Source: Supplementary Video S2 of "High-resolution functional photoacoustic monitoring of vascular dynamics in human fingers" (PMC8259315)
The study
The authors use high-speed optical-resolution photoacoustic microscopy, without contrast agent, to follow small blood vessels in the finger of one healthy volunteer, at rest and with an arm (brachial) cuff.

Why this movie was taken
One cross-sectional plane (B-mode) of the little finger is imaged continuously while a cuff, inflated above 150 mmHg to block the artery, is on and then released at 15 s. Brighter (dark red to yellow-white) means stronger photoacoustic signal, which in vessels comes from haemoglobin. Printed labels mark "Skin" (above) and "Blood vessels" (below). Under the image are a clock, a number and a running trace of relative vessel density (pixels above threshold with the skin signal removed, relative to the cuffed state), and a bar: red with cuff, blue without. The printed clock runs from 0.10 to 59.76 s. Scale bar 200 µm; resolution about 5 µm lateral, 30 µm axial. The wavelength used here is not stated.

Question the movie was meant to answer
Does the vessel signal in this plane differ between cuff on and cuff off, and if it changes, how, where and over what time?

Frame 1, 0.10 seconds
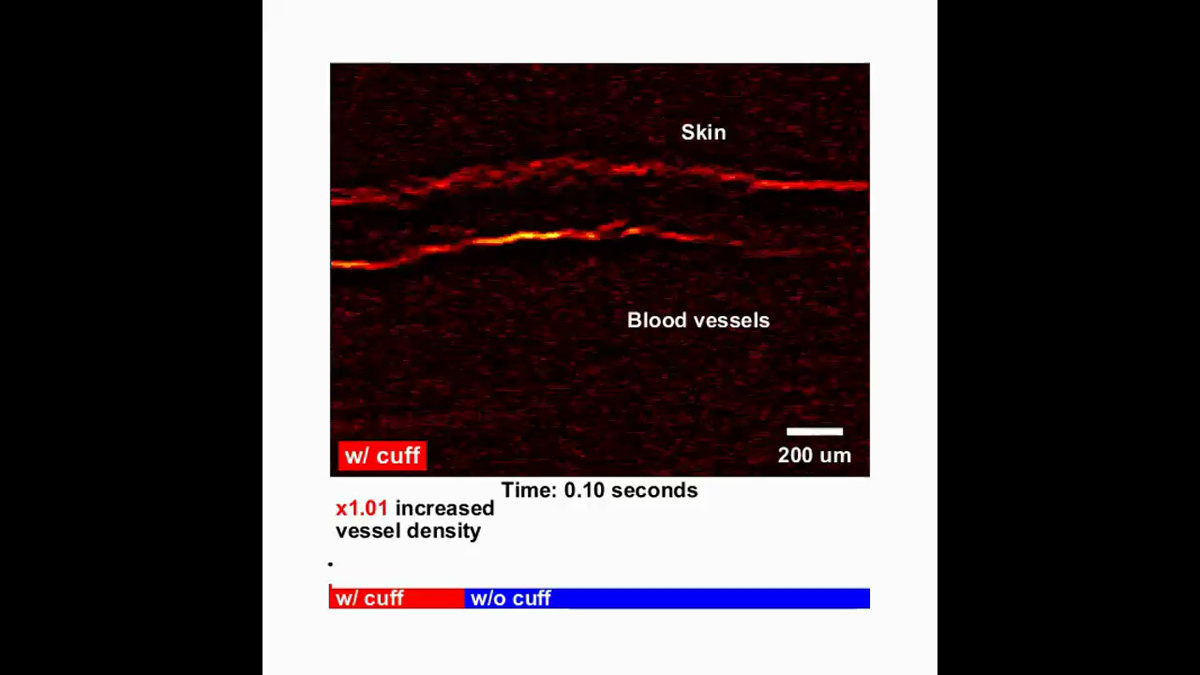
The little finger's skin is fed by digital arteries that branch into arterioles, capillary loops under the epidermis, and venules that drain them; in fingertip skin, sympathetically controlled arteriovenous shunts also carry much of the flow. Arterial pressure normally keeps these vessels filled, while arteriolar muscle tone sets how much blood reaches each one. The cuff, above arterial pressure, should stop both inflow and venous outflow at the arm, so its release tests how the finger's small vessels refill.

Now, under the cuff, the superficial vessels still hold blood: haemoglobin gives a thin, nearly continuous band that follows the skin contour, about 225-245 µm beneath it if the scale bar also applies in depth. This is probably capillary loops or the shallow plexus, cut by the imaging plane. The skin line above is probably absorption by epidermal pigment, not blood. The vessel band is strong on one side and in the middle but fades toward the other side, where vessels may be poorly filled or lie out of plane. Deeper tissue is mostly noise, perhaps through limited light penetration or focus, apart from a faint line roughly 800 µm below the skin on the strong side, which may be a deeper vessel or an acoustic echo.

The density of x1.01 is simply the cuffed reference. Signal shows that haemoglobin is present, not that it is flowing, and cannot here separate blood volume from oxygenation.

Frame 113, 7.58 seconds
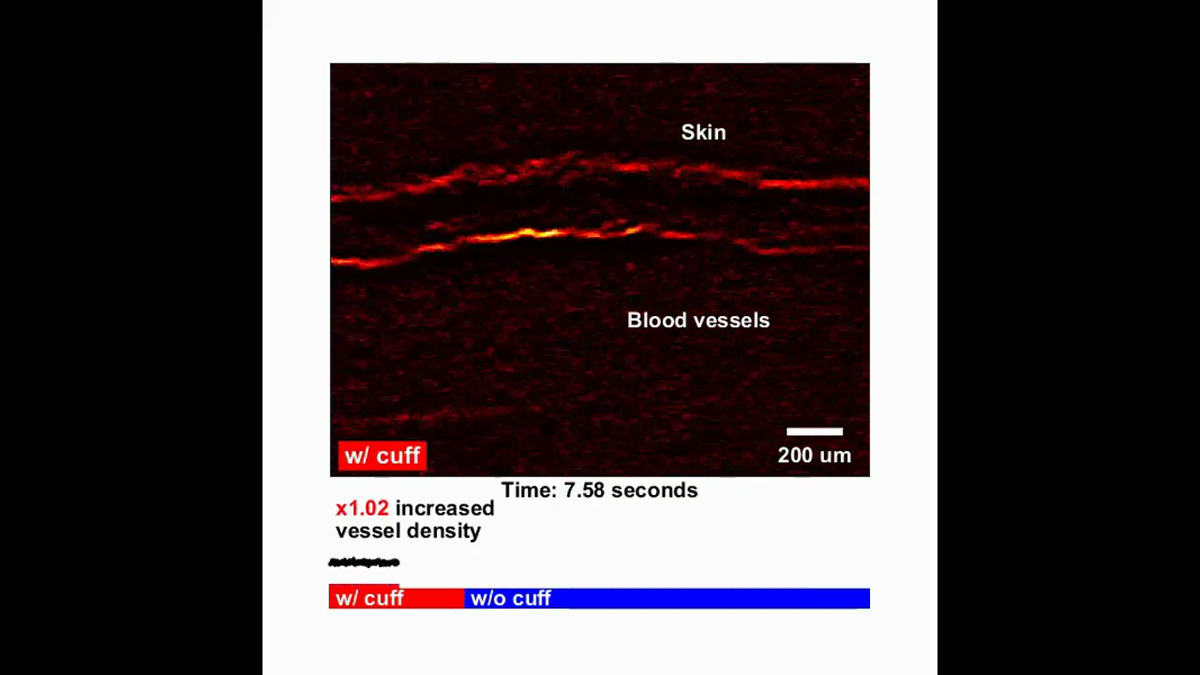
The superficial vessels neither fill nor drain measurably over these 7.5 s, and the finger has no visible pulse. Both fit a closed arm: with artery and veins blocked, blood already in the finger has little pressure gradient to move it, and no pressure wave arrives to stretch the digital arteries. Skin and vessels drift together by only 10-20 µm, with no rhythm at any likely heart rate above about 1 µm of jitter. In other work, vessels in a human finger moved up and down in phase with the blood volume pulse, and stopped doing so when a brachial cuff was inflated to 150 mmHg (PMC9133750), so this stillness is the best evidence here that the occlusion works.

The haemoglobin band keeps its course and its strongest stretch, and sampled density wanders between x0.92 and x1.10 before returning to x1.02, with no trend. The tissue is probably still consuming oxygen from this trapped blood, but a single signal at an unstated wavelength cannot show it.

A small spot just above the band and the weaker side of the band come and go together with slight shifts in the skin contour, so tiny finger movements through the plane are likelier than vessels opening or closing. This scatter of roughly 10% is the level a release response must exceed.

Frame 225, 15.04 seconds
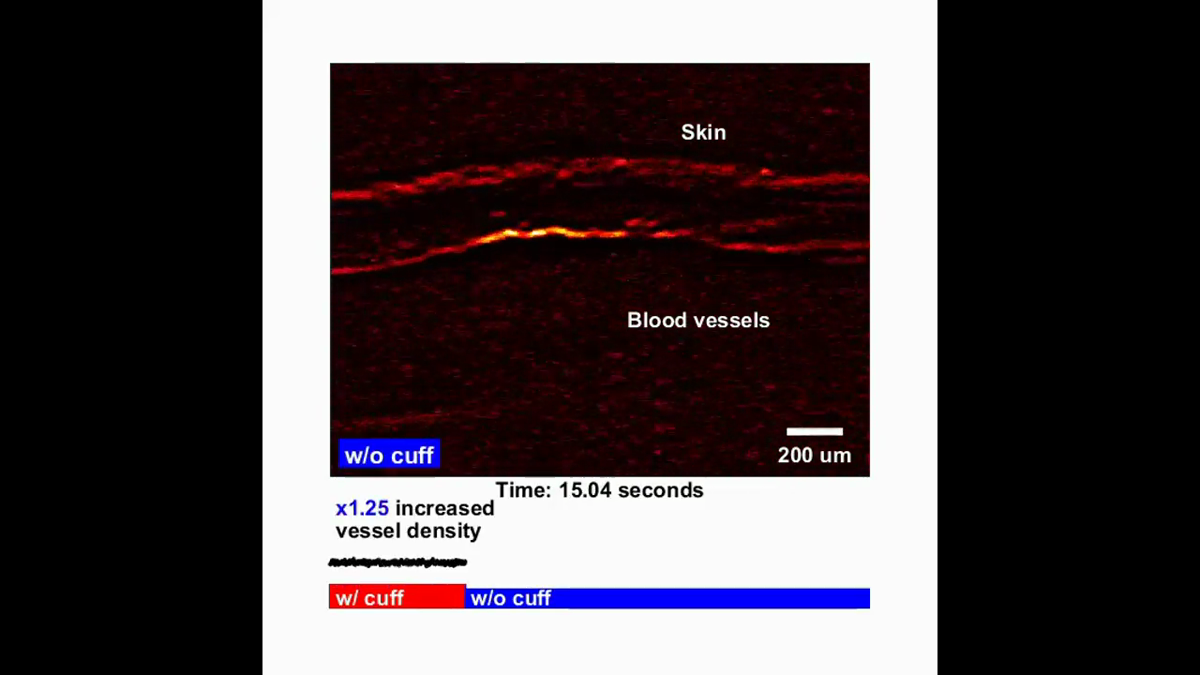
Until the cuff opens, the superficial vessels keep holding their trapped blood without net filling or emptying: sampled density runs from x0.87 to x1.07 with no trend, and the finger still shows no pulse. At 15.04 s, just as the label switches to no cuff, density reads x1.25, above every cuffed value sampled.

This is probably not yet refilling. Only 0.04 s has passed since the marked release, whereas a pressure pulse typically needs about a tenth of a second to travel from arm to finger, and a cuff takes time to deflate. The finger has moved instead. The epidermis begins to take a smoother contour, and the haemoglobin band a new course, between about 14.7 and 14.9 s, while the cuff label is still on, and both keep changing gradually from one image to the next. The band becomes thinner and dimmer at its strong-side end and more continuous on the formerly weak side. Handling or early deflation of the cuff probably shifted the finger, so the plane now cuts different vessels. A true inflow response would have to build or persist in this new plane over the coming seconds, ideally with a returning pulse.

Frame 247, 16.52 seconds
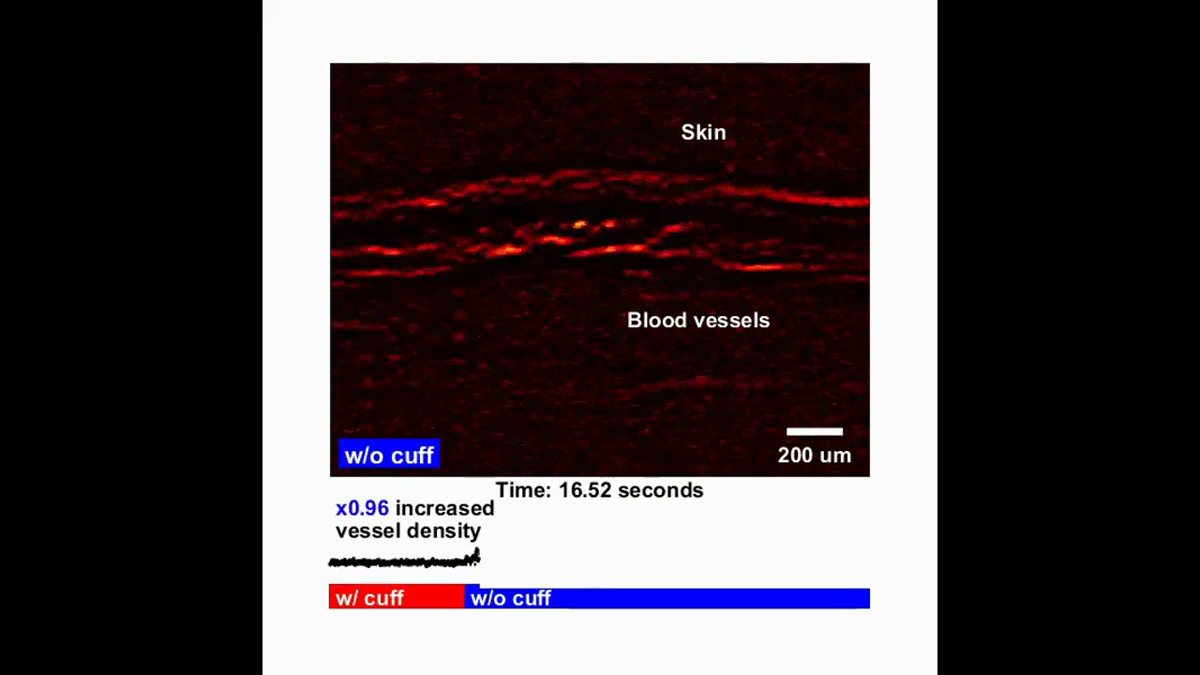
Within the first 1.5 s after release, the finger is moving through the imaging plane, and blood may also be starting to return to its small vessels. The single haemoglobin band breaks into short, overlapping segments, and compact spots appear between it and the epidermis from about 15.8 s. These could be capillary loops in the dermal papillae, either newly filled or simply brought into the plane.

Refilling is plausible on this timescale, since a restored pressure head would drive blood through the arterioles within a beat or two. But density falls from x1.25 to x1.10, climbs to x1.51 at 16.24 s and is x0.96 at 16.52 s. Vessels are unlikely to lose that much blood in 0.3 s. Over the same interval the skin contour shifts, individual spots come and go, and the faint deep line fades on one side while another appears elsewhere, so movement probably causes much of the swing. The values now exceed the cuffed scatter in both size and speed, but no sustained refill is established yet.

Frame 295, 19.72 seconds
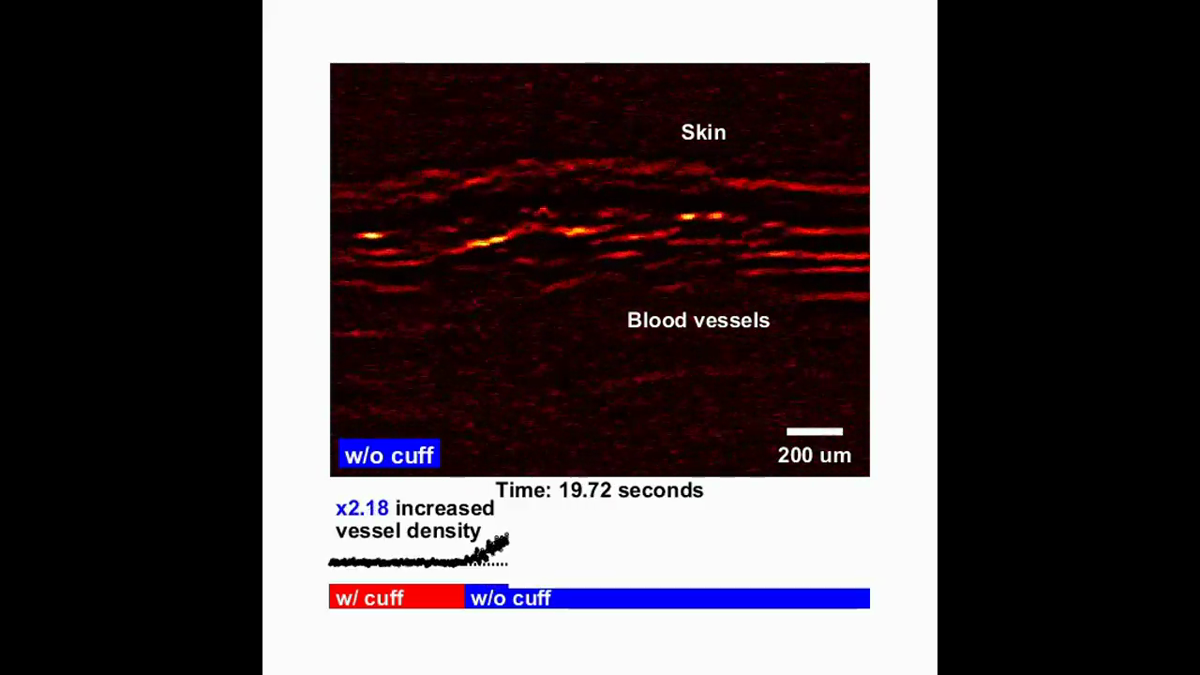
The finger's small vessels are now refilling as restored arterial pressure drives blood through the arterioles. This could be the start of reactive hyperaemia, with arterioles relaxed by the ischaemia, or simply recovery of ordinary filling. Sampled density reads x1.29, x1.86, x1.67, x1.95, x1.96 and x2.18, a rise well above the cuffed scatter. The pulse may be returning too: after large irregular movements, the whole tissue, skin and vessels together, lifts toward the surface by more than 10 µm just after 18.8 s and again just after 19.5 s, about one heartbeat apart.

The plane no longer cuts the vessels seen under the cuff, so cuffed and released views cannot be matched directly. Within the released period, however, the finger twice returns to a similar skin contour. The 16.52 and 18.64 s poses are alike, as more closely are 17.04 and 19.18 s, and each later view holds more blood-filled segments. Movement alone is therefore an unlikely cause, although it adds the flicker.

Vessels on the formerly weak side gain most: blood now marks several stacked, nearly horizontal segments, the deepest about 390 µm below the epidermis. That one is faint at 17.04 s and clear by 18.12 s, suggesting a dermal plexus filling beneath the original band. The epidermis does not brighten, which argues against a general signal increase. Oxygenated inflow could also alter absorption, so density is not a pure measure of volume.

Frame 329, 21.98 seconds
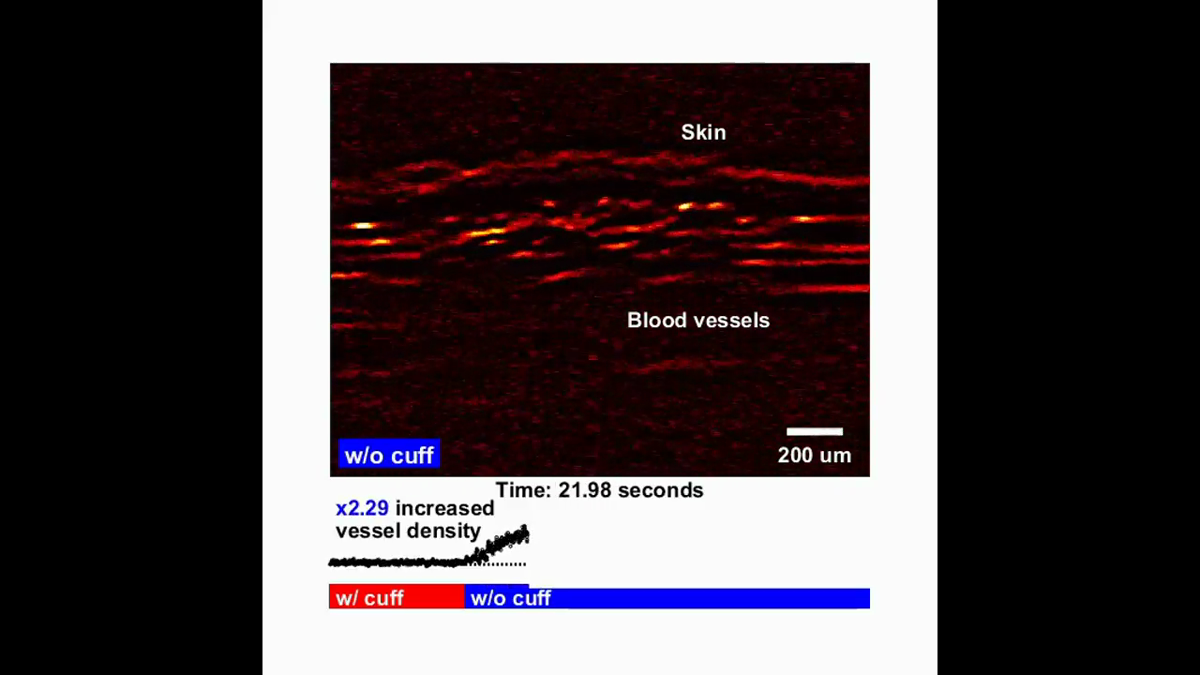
The finger's pulse is back. Skin and vessels lift together toward the surface at 20.2, 21.0 and 21.9 s, by about 17 µm, quickly each time, then settle slowly. A steady interval of about 0.8 s, or 75 beats per minute, with a fast rise and slower fall, is what arterial pressure waves reaching the digital arteries should produce; in other work such movement matched the finger's blood volume pulse (PMC9133750). This rhythm was absent under the cuff, so it shows independently of density that arterial inflow has resumed.

The small vessels stay well filled, and filling slows. Sampled density reads x2.20, x2.10, x1.97, x2.21, x2.58 and x2.29, roughly twice the cuffed level. The poses at 19.72 and 21.18 s match closely, and so do the blood-filled segments and density (x2.18 and x2.21), so little was gained over those 1.5 s. As vessels approach the volume their walls and the local pressure allow, each beat should add less. Inflow may still be high, because density does not measure flow.

Blood persists in the stacked segments on the formerly weak side, supporting lasting filling of a dermal plexus. By 21.98 s the central vessels appear as more numerous short segments, but the epidermal contour has shifted too, so new filling cannot be separated from a new cut. Faint deeper lines on the strong side are almost evenly spaced, so some may be acoustic echoes that inflate density.

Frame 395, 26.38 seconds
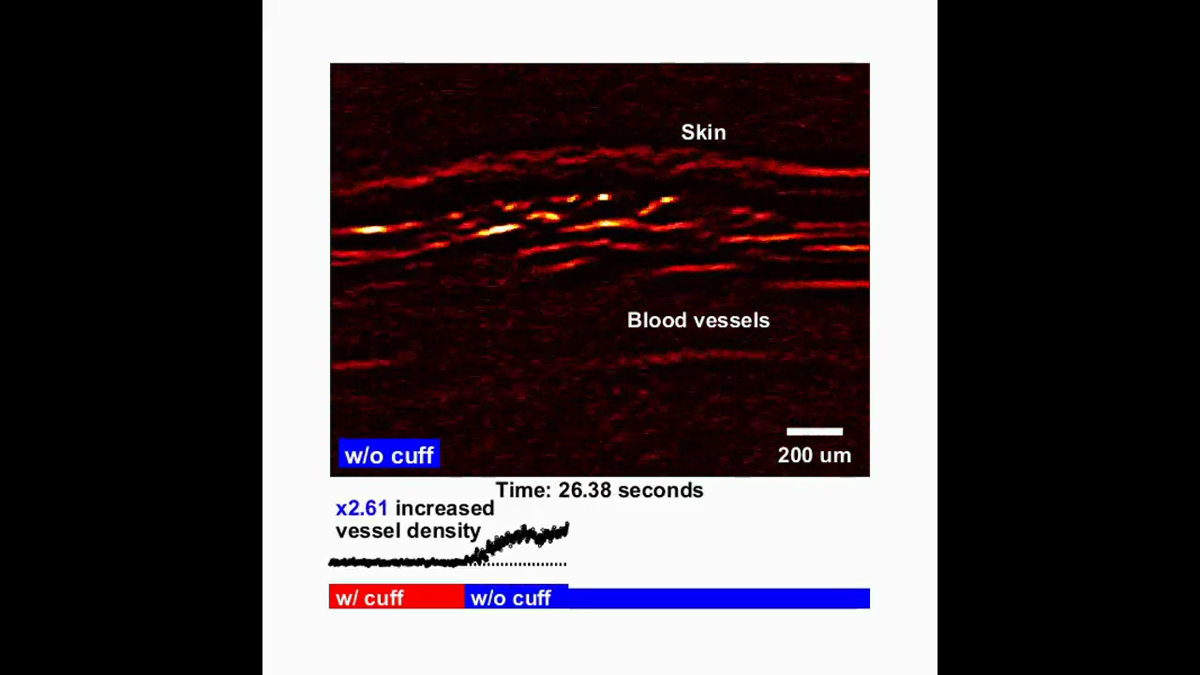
The finger's small vessels remain filled and pulsing about 11 s after release; either continuing reactive hyperaemia or restored ordinary inflow would do this. Skin and vessels still lift about 15 µm with each beat, every 0.8 s. Sampled density slips from x2.29 to x1.96 at 23.46 s, then reads x2.40, x2.18, x2.40 and x2.61. The running trace shows the same shallow dip near 23 s before rising again, which might reflect a brief fall in local blood volume as tone or venous drainage varies, but the finger also shifts in the plane. Between 24.12 and 24.92 s, one beat apart and in almost the same pose, density drops by 0.22, so the final rise is only modest against that flicker.

The latest gain is local and abrupt. Between about 25.2 and 25.5 s, haemoglobin signal strengthens in compact spots beneath the central epidermis, probably papillary capillary loops, and in segments just below them, while the deepest weak-side segment dims slightly. Several vessels are rearranged in the same third of a second, so a new cut is likelier than loops filling. The new arrangement does resemble that at about 17.6 s, when density was nearer x1.6-1.9, which supports real filling over the intervening 9 s.

The evenly spaced deep lines on the strong side no longer persist as a set, which weakens my simple echo explanation. The deeper central arc is clearer, but could be either vessel or echo.

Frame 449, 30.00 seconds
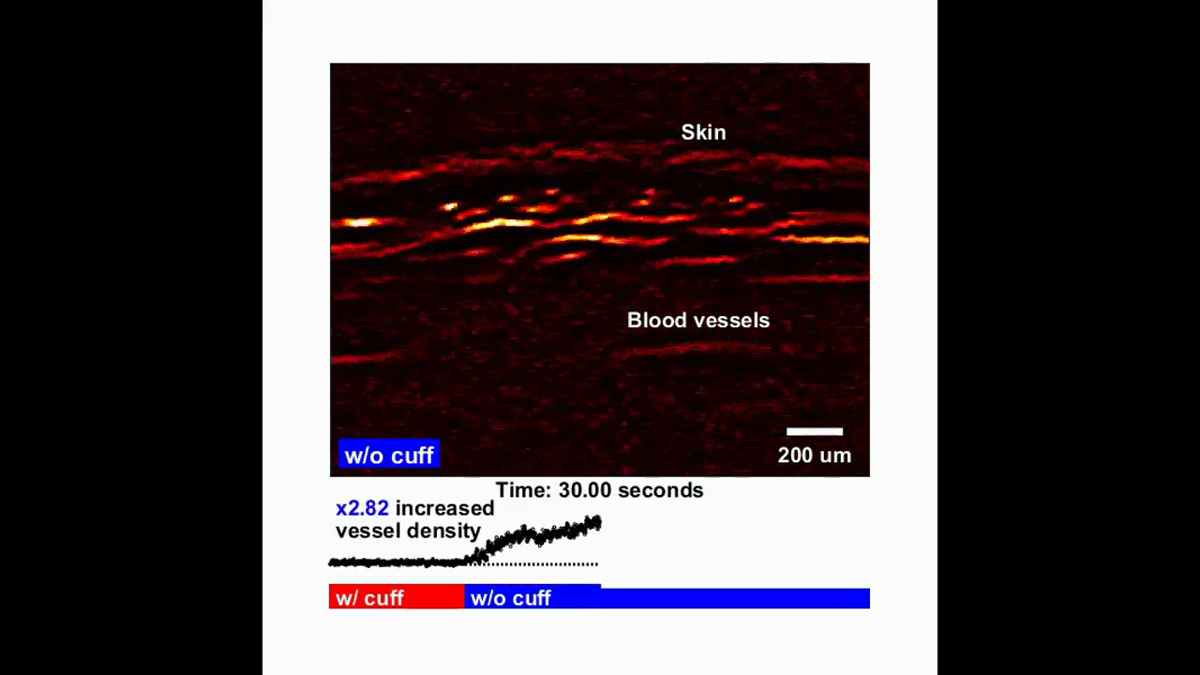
The finger's small vessels stay filled and pulsing 15 s after release, and density still creeps up, but the clearest new step looks like a change of cut rather than venules filling. Sampled density reads x2.60, x2.53 and x2.48, then x2.76, x2.91 and x2.82, with the step between 28.12 and 28.80 s.

The haemoglobin signal strengthens in nearly horizontal segments about 300 µm below the epidermis, in the centre and on the formerly weak side, and stays strong to 30.00 s. This bright, flat pattern already appears at 27.86 s, gives way to the previous arrangement from about 28.0 to 28.4 s, and returns by 28.5 s. Slow distension of compliant venules should not reverse and reappear within half a second, so the plane is probably moving back and forth between neighbouring cuts; gradual filling beneath this is possible but not shown by the step. The epidermis does not brighten, arguing against a general signal gain.

The brightest central papillary spots had faded by 27.60 s while the pose changed little; varying flow through individual loops or slight movement could explain it. Heartbeat lifts of about 15 µm continue every 0.8 s, on top of a slow rise of the whole tissue by some 25 µm, which could be finger swelling or drift.

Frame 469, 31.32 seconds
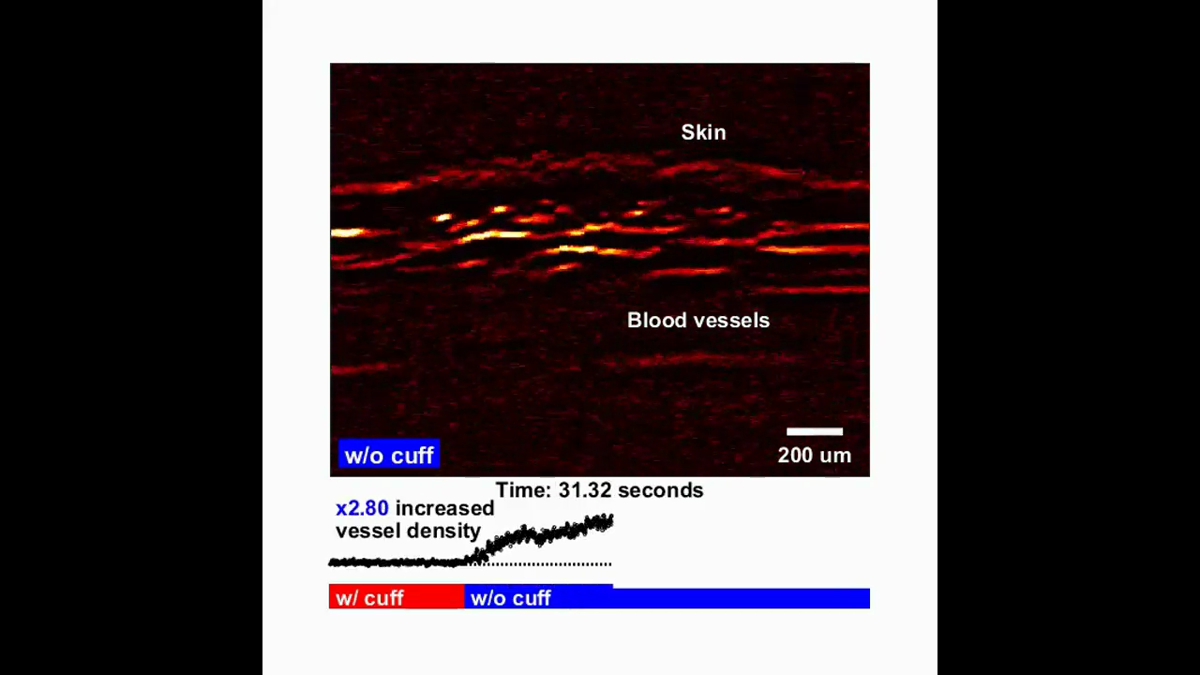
The finger's small vessels hold their filled volume about 16 s after release, with no measurable net filling or emptying. Sampled density reads x3.10, x2.58, then x2.86 three times and x2.80, so it ends where it began.

The same vessels can be followed throughout. Papillary spots and plexus segments keep their arrangement while sinking together by roughly 40 µm, so this is mainly tissue movement: a slow sinking of the finger, interrupted by a lift of about 15 µm with each heartbeat. The weak-side epidermis drops further than the vessels beneath it, perhaps because the plane now cuts a different part of a skin ridge.

On that side, haemoglobin signal weakens toward the outer end of one plexus segment and strengthens in the segment just above. Blood could be redistributing, but a changed cut or focus is likelier.

Density falls by 0.52 within 0.26 s while the vessel pattern barely alters. The beat is plain in the tissue's position, but density has not followed it consistently since release, so faint vessels crossing the threshold explain this fall better than arterial pulsation.

